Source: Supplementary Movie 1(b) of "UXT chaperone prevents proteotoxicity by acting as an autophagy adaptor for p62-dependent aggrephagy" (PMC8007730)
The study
The authors study UXT, a prefoldin-like chaperone that binds the autophagy receptor p62, and test what it does in cells that accumulate misfolded proteins. Here they use primary dorsal root ganglion (DRG) neurons isolated from day 13.5 mouse embryos.

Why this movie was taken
It follows neurons under proteasome inhibition when UXT is overexpressed. Neurons were cultured for 2 days, given lentivirus carrying mCherry-fused UXT, and 2 days later treated with 2.5 µM MG132, a proteasome inhibitor. The companion movie (a) shows neurons given mCherry alone. This is a single differential interference contrast (DIC) view in grey; no fluorescence is shown. mCherry was imaged only at the end, to identify transduced cells, which are marked with red asterisks; unmarked neurons are non-transduced. Arrowheads added by the authors point to membrane changes in transduced (red) or non-transduced (white) cells. Images every 20 min for 28 h after MG132; the printed clock is in hours:minutes. No scale bar is visible in the frames supplied.

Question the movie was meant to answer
How do the shape and survival of transduced and non-transduced neurons change over time in MG132, and when?

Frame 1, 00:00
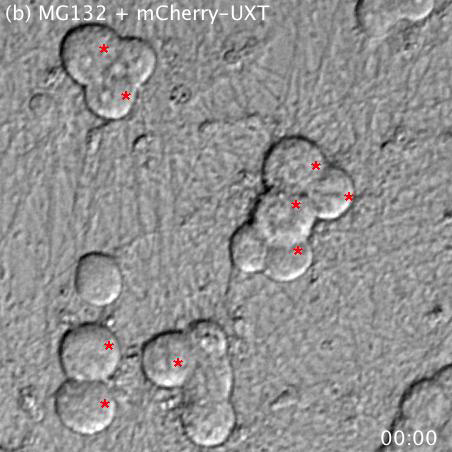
These are sensory neurons from embryonic mouse dorsal root ganglia, four days in culture, with round somata sitting singly or in small clusters. A thin process leaves at least one cluster, and the fine linear texture between somata is probably a mat of neurites, perhaps with flat non-neuronal cells. Neurons do not divide, so they cannot dilute misfolded proteins and depend on proteasomes and autophagy to remove them. MG132 blocks the proteasome, so ubiquitinated proteins should build up and shift the load toward p62-dependent autophagy, the route that UXT, as a p62-binding chaperone, might influence. Nine marked somata carry mCherry-UXT, and their unmarked neighbours, some in the same clusters, serve as controls in the same dish. Because mCherry was read only at the end, a transduced cell that died early and lost its signal could be counted as unmarked.

At time zero both groups look largely healthy: most somata have smooth, continuous outlines in DIC, with no blebbing and no author arrowheads. One unmarked soma in the lower cluster has a coarse granular or vacuole-like spot, which may predate the drug. Protein aggregates cannot be seen here, so membrane shape and soma integrity will have to report the stress.

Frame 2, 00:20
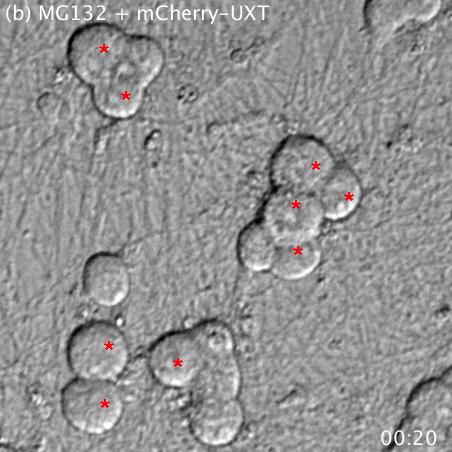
The neurons show no clear response in the first 20 minutes of MG132. Both transduced and non-transduced somata keep smooth, closed outlines without blebs or swelling, and the fine processes leaving the clusters persist. The whole field has moved together, which is stage drift rather than migration, and the asterisks stay fixed, so each must be matched to its original soma.

This quiet is expected. MG132 enters cells and inhibits proteasomes quickly in other systems, but damage usually follows only after undegraded proteins have accumulated over hours. Ubiquitinated proteins may already be rising here, unseen by DIC. The marked soma in the lower cluster meets its vacuole-bearing neighbour along a slightly smoother contour, probably a small shift in contact or focus. That neighbour's vacuole-like spot is unchanged, so it predates any visible drug effect. UXT neurons and controls cannot yet be told apart by shape or survival.

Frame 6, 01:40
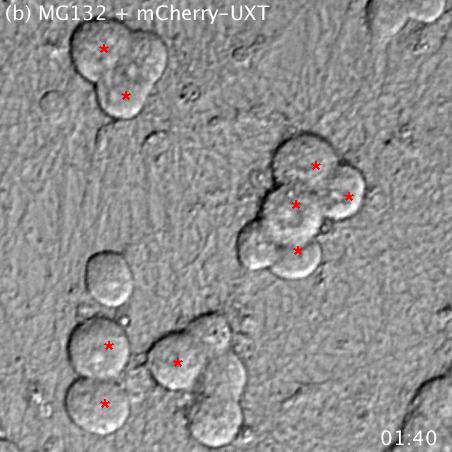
All the neurons survive the first 100 minutes of proteasome block with their membranes closed, but somata in the lower cluster are rearranging their contacts. The vacuole-bearing unmarked soma and the unmarked soma below it shared an almost continuous edge at 00:20. A notch appears between them by 00:40 and persists to 01:40, leaving each cell more rounded. Neurite or cytoskeletal tension and adhesion between the somata have probably shifted, although a small change in height could also expose the cleft. One cell boundary is too little to attribute to MG132.

Inside the upper marked soma of the neighbouring pair, a bright spot appears by 01:20 and is still there at 01:40. It could be a vesicle, a nucleolus coming into focus or an early inclusion; DIC alone cannot identify it as aggregated protein. Without blebbing, collapse or loss in either group, UXT has had no visible effect on survival so far, as expected if damage needs hours of protein build-up.

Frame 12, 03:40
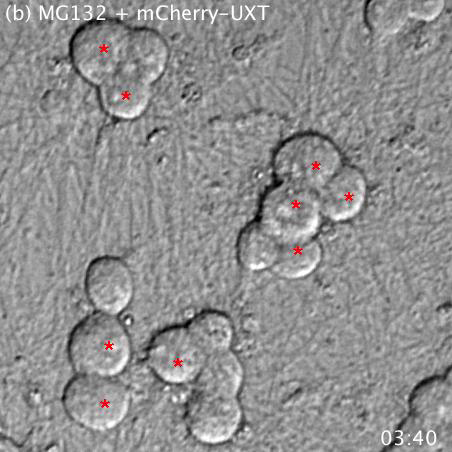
The neurons are still alive and intact at 3 h 40 min, and the main event is that somata pull together. The single unmarked soma and the upper marked soma of the pair close the gap between them, coming into contact by about 03:20. Both shift toward each other, and from about 02:20 the marked soma draws out a blunt point on the facing side, so this is not stage drift. Tension in neurites or adhesion between the cells probably drives it, as in DRG cultures that gather into ganglion-like clusters, so it need not be an MG132 effect.

In the upper-right cluster, the cleft around the right-hand marked soma is sharper, suggesting slight rounding, though a focus change could contribute.

The bright spot noted earlier travels across its soma until it lies by the asterisk at 03:00, and it is still there at 03:40. The approaching unmarked soma shows a similar spot until about 03:00. One compact spot that moves steadily fits a nucleolus carried by a turning nucleus better than a fixed inclusion, and its presence in an unmarked cell argues against a UXT-related structure. With no blebbing or loss in either group, UXT's effect cannot yet be judged.

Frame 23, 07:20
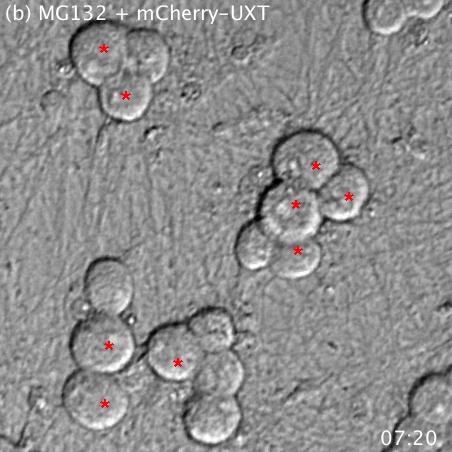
Between 03:40 and 07:20 the neurons stay alive, but their somata round up and become more distinct from one another. In all three clusters the clefts deepen in both groups: the unmarked soma of the upper-left trio now has its own clear edge, the marked somata at upper right look more spherical, and the lower unmarked pair are more sharply separated. The change is gradual. It probably reflects greater cortical tension or weaker cell-cell adhesion, and could be an early stress response to proteasome block, though slow focus change may sharpen the borders too.

The upper marked soma of the pair also edges toward the lower cluster's marked soma, with a short process in the narrowing gap, so clustering continues.

By 06:40 a faint, pale rounded outline appears beside the single unmarked soma. It could be an early bleb, a neurite swelling or a neighbouring flat cell; its attachment is unclear, and the authors have not marked it. No soma collapses, so UXT shows no survival difference yet.

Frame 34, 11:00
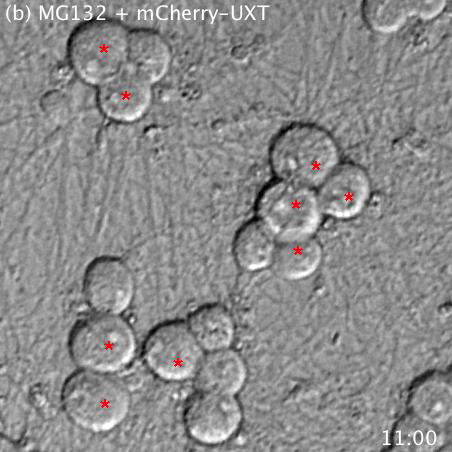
The neurons are still holding out at 11 hours: no soma in either group has collapsed, detached or formed a clear bleb, and neurites still cross the dish. Proteasome block has probably loaded them with ubiquitinated proteins by now, but autophagy and chaperones may still be coping. Because unmarked neurons survive equally well, UXT cannot yet be credited with protection.

Rounding continues slowly. The vacuole-bearing unmarked soma separates more clearly from its lower neighbour, while the lower cluster's marked soma edges closer to the pair. The uppermost marked soma at upper right shifts slightly outward, its rim becoming finely uneven from about 09:20. This could be early membrane ruffling or stress in the cortex, but focus may contribute. A process below this cluster is more distinct, so its neurites persist.

The pale outline beside the single unmarked soma has faded rather than enlarged, and that soma remains smooth, which weakens the earlier suggestion of a bleb.

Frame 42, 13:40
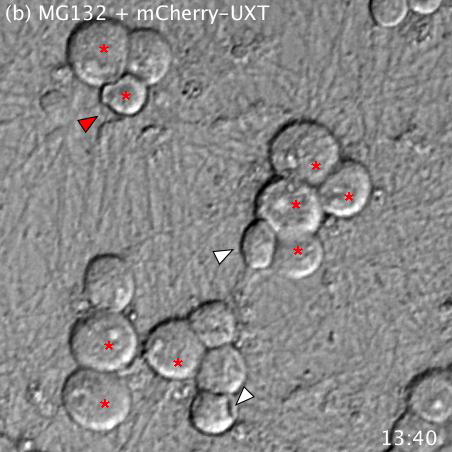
The neurons' tolerance of proteasome block is now ending, cell by cell. The lowest unmarked soma of the lower cluster changes first: by 12:00 the authors mark its edge, and by 12:20 it has shrunk, later showing a sharp internal or surface fold. By 12:40 the lower marked soma of the upper-left trio is flagged too, and from 13:00 it contracts into a smaller, uneven body with a blunt bulge. An unmarked neuron cut by the top edge also condenses from about 13:00. The unmarked soma at upper right is flagged at 12:40 but narrows more gradually through 13:40.

In the faster cells, losing volume within 20 to 40 minutes, after some 12 quiet hours, suggests a threshold rather than steady decline. Probably apoptosis has begun, with ion and water loss and actomyosin contraction pushing out the membrane, but DIC cannot show caspase activity. The three flagged somata remain attached.

UXT therefore does not protect every neuron. One of nine marked somata and two of six unmarked ones in these groups are affected, too few to compare. The upper-right soma with the uneven rim has not collapsed, so that roughness was not an immediate prelude to shrinkage.

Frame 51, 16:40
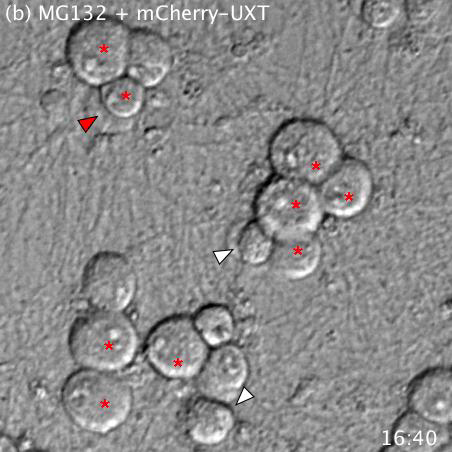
Neurons are still failing one at a time, and those that shrank earlier are now losing an orderly surface. The lower marked soma of the upper-left trio turns ragged by about 14:20, and by 16:40 it is a small round body within a pale, thin-walled halo. The flagged unmarked soma at upper right becomes granular by about 15:00. The halo is probably fluid-filled bleb membrane lifted off a condensed cell body, as in apoptotic blebbing, though DIC cannot test membrane permeability.

The lowest unmarked soma loses its sharp fold, roughens and pulls away from its neighbour. Two new failures follow in the same cluster. The middle unmarked soma contracts between 13:40 and 14:20, losing about 15% of its outline area and gaining a dark rim; by 15:40 the rim softens, and by 16:40 it has regained its size with several coarse granules inside. The uppermost, vacuole-bearing unmarked soma contracts between 15:20 and 15:40 and condenses further by 16:40. At the top edge, the unmarked neuron that condensed earlier swells and roughens at 14:40, and its neighbour turns granular and smaller.

The tally is now four of six unmarked and one of nine marked, which leans toward UXT protection but remains small. The fine neurite texture also fades in the area beside the single unmarked soma, suggesting axon degeneration there, unless focus has shifted.

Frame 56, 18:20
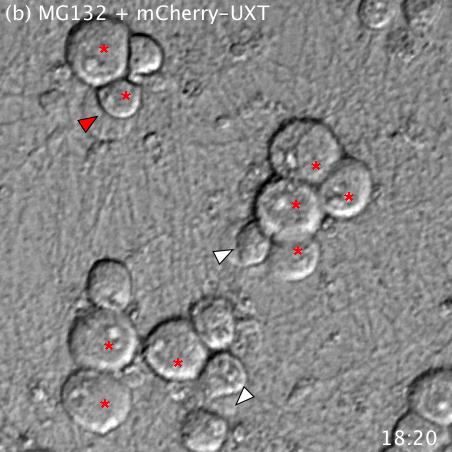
The two unmarked neurons still intact in these clusters now fail almost together. From about 17:00-17:20 the single unmarked soma and the one in the upper-left trio contract, each losing roughly 40% of its outline area by 18:00-18:20; the latter ends as a small body pulled back from its neighbours. In the lower cluster, the middle unmarked soma, which had contracted and re-expanded earlier, retracts from its lower edge by about 17:20, leaving a straight margin and a pale pocket that is probably a membrane bleb.

The uppermost, vacuole-bearing soma of that cluster is most compact around 17:00, then swells and roughens from 17:40, with a pale bubble alongside by 18:20. Shrinkage followed by blebbing is a typical apoptotic order; in staurosporine-treated neurons volume loss also came before blebbing (PMC7723978). In the study's companion recording, an MG132-treated neuron that condensed, then swelled with a thin-walled bleb, stained for cleaved caspase-3, so this is probably the same programme.

All six unmarked somata are now affected, against one of nine marked ones; the other eight marked somata remain full-sized, most of them wider than at the start, even when touching dying neighbours. This strengthens the case that UXT delays death within the cell expressing it, perhaps through p62-dependent clearance. Loss of mCherry from dead cells could still bias the count, although one shrunken soma retained enough to be marked.

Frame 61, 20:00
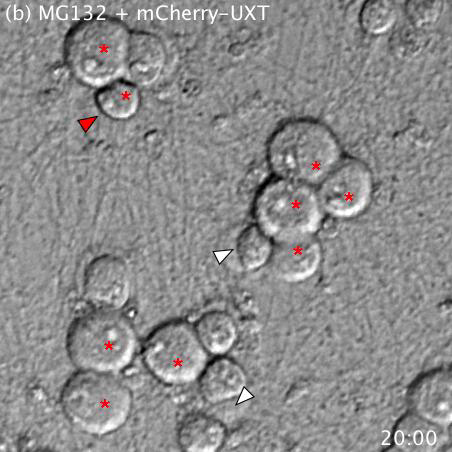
Two of the shrunken unmarked neurons now abruptly re-expand, leaving the compact stage of death. The single unmarked soma loses its strong rim between 18:20 and 18:40, and the one in the upper-left trio follows by 19:00, swelling from a compact body into a pale, grainy one with a faint halo. The thin neurite that left the single soma, still visible at 18:20, is lost by 19:00, so its axon probably breaks down at the same moment. Adjacent marked somata stay crisp, which argues against focus. Each change takes 20 minutes or so and comes roughly one to two hours after shrinkage.

Membrane rupture with leakage of cytoplasm is one explanation. However, DIC contrast depends on how dense the cytoplasm is, and here it falls only to about its level before contraction, so water re-entry with blebbing of a still-enclosed cell fits as well. Secondary necrosis is possible but not shown.

Other dying cells take a different course: the uppermost unmarked soma of the lower cluster sheds its rough margin and becomes a small, smooth body, while the shrunken marked soma loses its pale halo but stays dense.

The other eight marked somata remain full-sized, supporting UXT protection. However, a ruptured cell could lose its mCherry, so the labelling bias still matters.

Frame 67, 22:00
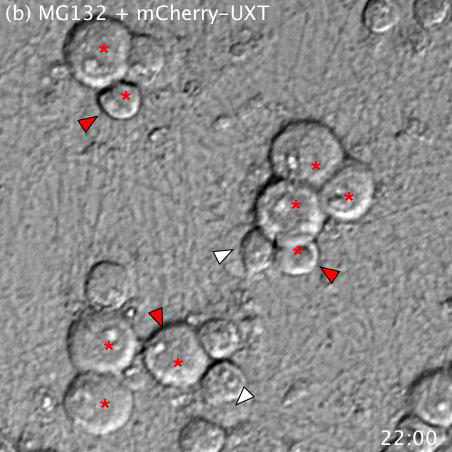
Proteasome block is now overcoming a second UXT-expressing neuron, so UXT's protection looks more like delay than immunity. The lowest marked soma at upper right is flagged at 20:40 while still broad, then contracts from about 21:00 to 22:00 into a compact, bright-rimmed body, opening a cleft beside its neighbours. This resembles the earlier shrinkage of unmarked cells, so the same death programme, probably apoptosis, seems to be reached later. Perhaps extra UXT buys time until p62-dependent clearance is saturated, or this cell expresses less of it; DIC shows neither.

The lower cluster's marked soma is also flagged at 20:40 but keeps its full size, so its membrane change is not yet collapse. The tally is two of nine marked somata shrunken, against all six unmarked by 18:20.

Among the unmarked cells, the pale soma in the upper-left trio changes little, while the single soma regains a distinct dark rim by 22:00, which argues that it kept an enclosing membrane rather than emptying. The uppermost soma of the lower cluster loses its smooth outline again. At the lower-right edge, a small unmarked neuron condenses from about 21:00 beside a larger one that looks unchanged.

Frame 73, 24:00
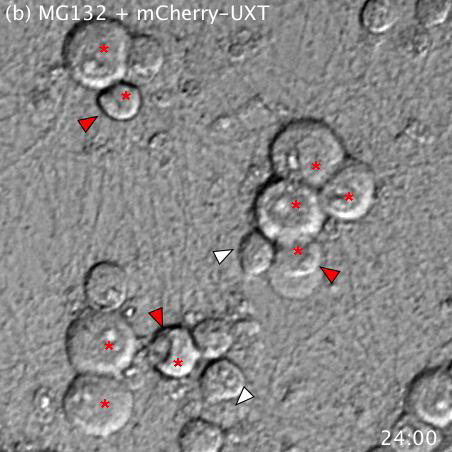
A third UXT-expressing neuron now collapses, and the second moves on from contraction to ballooning, so extra UXT has not visibly changed the way these cells die. The lower cluster's marked soma, flagged at 20:40, begins to lose volume around 22:40. By 23:00 a hollow has formed on one side, and by 24:00 the cell is a small, bright body with a sharp fold, much like the first unmarked casualty. Its unmarked neighbour shifts along with it, suggesting adhesion survives the shrinkage.

The lowest marked soma at upper right stays compact until 23:00, then within 20 minutes pushes out a smooth, thin-walled bubble that keeps enlarging to 24:00. Fluid has probably entered where membrane lifted off a weakened cortex, forming a large apoptotic bleb. Other cells in MG132 make similar blebs after shrinking, including unmarked ones in the companion dish that received mCherry alone.

Six of nine marked somata remain full-sized, against none of six unmarked. That both dying cells were still mCherry-positive at the end weakens the labelling-bias concern, though fully ruptured cells could still be missed.

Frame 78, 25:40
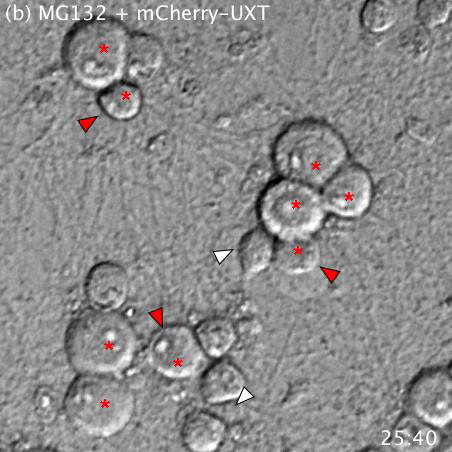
The third UXT-expressing neuron to collapse now partly re-expands, as earlier unmarked casualties did. The lower cluster's marked soma stays small and sharply folded until 24:20. By 24:40 it has become a broader, softer-edged body, still well short of its size before collapse, and it stays that way to 25:40. Recovery could also restore volume, but the abrupt jump and weaker DIC contrast match the swelling that followed contraction in unmarked cells, so apoptotic blebbing or early secondary necrosis is likelier. It keeps a rim, so it has not visibly emptied.

In the lowest marked soma at upper right, the bubble fades and loses its edge while the body remains, suggesting that the bleb membrane has become leaky. The shrunken unmarked soma beside it tapers to a point, perhaps held by a remaining attachment.

A fourth UXT-expressing neuron is probably entering contraction: from about 25:00 the right-hand marked soma at upper right draws in, losing roughly a fifth of its outline area by 25:40 as its rim darkens and a cleft opens beside it. The central soma is about a tenth smaller and its rim brighter. The other marked somata keep their size. UXT still appears to delay death.

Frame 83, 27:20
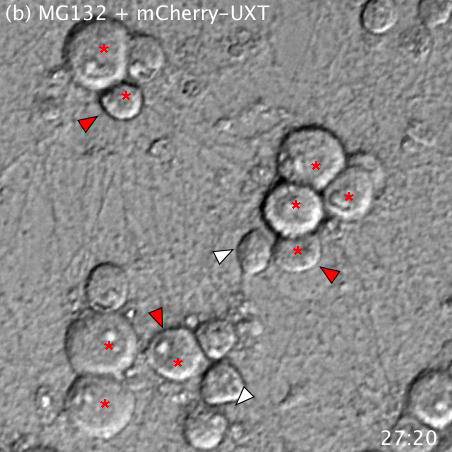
A fourth UXT-expressing neuron now moves abruptly from contraction to blebbing. The right-hand marked soma of the upper-right cluster shrinks further, reaching about two thirds of its former outline area by 27:00, strongly contrasted and pulled away from its neighbour. By 27:20 it has swollen, lost its sharp rim and raised a pale, thin-walled bubble on its outer side, with a rounded internal outline, possibly the nucleus, now visible. Water entry with membrane lifting off a weakened cortex would explain this, as in the earlier casualties; whether the membrane has failed cannot be seen.

Two more marked neurons are contracting. The central soma loses about a third of its outline area between 25:00 and 27:00, becoming a compact body with a smooth, dark outer rim, a loss comparable to that of cells already counted as failing, but it has not blebbed. The uppermost marked soma shrinks from about 26:20, by nearly a fifth at 27:20, and its rim becomes smoother and darker.

The marked pair and the large soma of the upper-left trio keep their full size. Four of nine marked somata have now failed and two are contracting, against all six unmarked affected by 18:20, so UXT appears to postpone death by hours, to a different extent in each cell.

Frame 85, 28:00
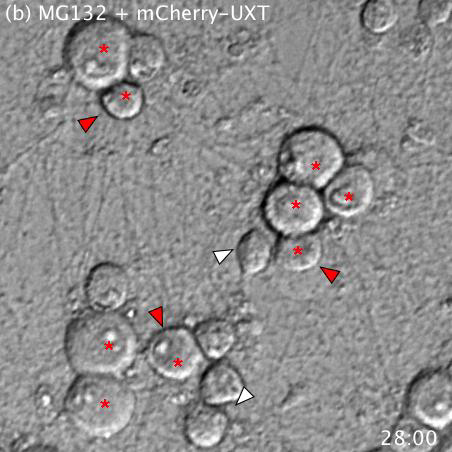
The right-hand UXT-expressing neuron has lost its bleb within 40 minutes of raising it. The thin-walled bubble is faint by 27:40 and gone by 28:00, leaving a pale body with its inner outline still visible. The bleb probably became leaky or burst, faster than in the lowest marked soma. Retraction is less likely, because the cell does not regain its dense rim. It still carried mCherry at the end, so its rupture may be incomplete or the UXT fusion may be held in protein complexes. This weakens the labelling-bias concern without removing it.

The uppermost marked soma shows at most slight further shrinkage. The central soma holds at its contracted size, so it may be close to blebbing rather than stable, while the marked pair and the large upper-left soma stay full-sized.

At 28 hours, four of nine marked somata have failed, two more are contracted and three are full-sized, against all six unmarked affected by 18:20. UXT probably delays death, perhaps by improving handling of misfolded proteins. In the companion mCherry-alone field three of five marked neurons collapse, all by about 16:40, which argues against protection by transduction itself, but that field has few marked cells and its two marked survivors are both large.

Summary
Embryonic sensory neurons cannot dilute misfolded proteins by dividing, so blocking their proteasomes with MG132 probably shifts the load to chaperones and p62-dependent autophagy, where UXT could help. For about 12 hours both groups tolerate the block; somata round up and gather without collapsing. From 12:00, single neurons lose volume, often within 20-40 minutes, beginning with two unmarked somata and one UXT-expressing soma by 13:20. Four of the six unmarked somata in the main clusters are affected by 16:40 and all six by 18:20. Three more UXT-expressing neurons contract from about 21:00, 22:40 and 25:00, the last blebbing at 27:20. By 28:00 two others have lost about a third and a fifth of their outline area, and three are full-sized.

Most dying cells contract, then re-expand, roughen or raise thin-walled blebs. In the companion recording (c), a neuron that followed this course in MG132 stained for cleaved caspase-3, so apoptosis is likely here too. Whether pale, re-expanded cells have ruptured is not shown: their contrast returns only to its level before contraction. UXT may delay failure, but does not visibly change its form.

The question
The movie answers partly. Timing and shape are clear: both groups look healthy at 07:20, collapse starts at 12:00-13:20, and by 18:20 six of six unmarked somata but one of nine marked ones are affected. At 28:00 four marked somata have failed and two are contracting. The frames at 16:40, 18:20 and 28:00 show this divergence, which fits delayed death with UXT.

The mCherry-alone movie supports this: three of its five marked neurons collapse, one by about 06:20 and two between about 13:20 and 16:40, earlier than all but one UXT casualty. In HEK293T cells under MG132 with a misfolded SOD1, UXT moved half-death from about 18 to 27 hours (PMC11910115). The cause is still less clear here. Four unmarked neurons at the field edge were left out of the count; three fail, at about 13:00 to 22:40, and one large one looks intact at 28:00. Cell size differs between groups, end-point labelling could miss cells that lost mCherry, and more fields are needed.

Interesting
1. Soma size tracks survival, with or without UXT. The three full-sized marked neurons and the two that contract last were among the largest at the start, and nearly all unmarked cluster cells were small. In the mCherry-alone field, three large neurons, one of them unmarked, also keep their size to 28:00, while five smaller ones measured all shrink. Size therefore confounds the comparison. Even so, two of three small marked neurons outlast every unmarked cluster cell of similar size, which size alone does not explain. I am fairly sure of the pattern, not its cause; size-matched, subtype-labelled neurons with measured UXT levels would test it.

2. Several neurons widen before any collapse, by roughly 10-20% in diameter, including marked survivors and the single unmarked soma between 00:00 and 16:40. Debris spacing does not change, so this is not magnification, and the large mCherry-alone survivors barely widen. Protein retention, water uptake or flattening could explain it; swelling before apoptosis is reported in other cells (PMC7723978). Three-dimensional volume and dry-mass imaging, with and without MG132, would separate these.

3. Failed cells diverge in the end. The first marked casualty blebs early, then stays small and dense to 28:00, whereas the right-hand marked soma contracts to about two thirds of its area over two hours and then swells into a pale body. The middle unmarked soma shrinks, regains its size within two hours, and then retracts again from one side. These may be stages or different routes; caspase reporters, a membrane-impermeant dye, and caspase or necroptosis inhibitors would distinguish them.

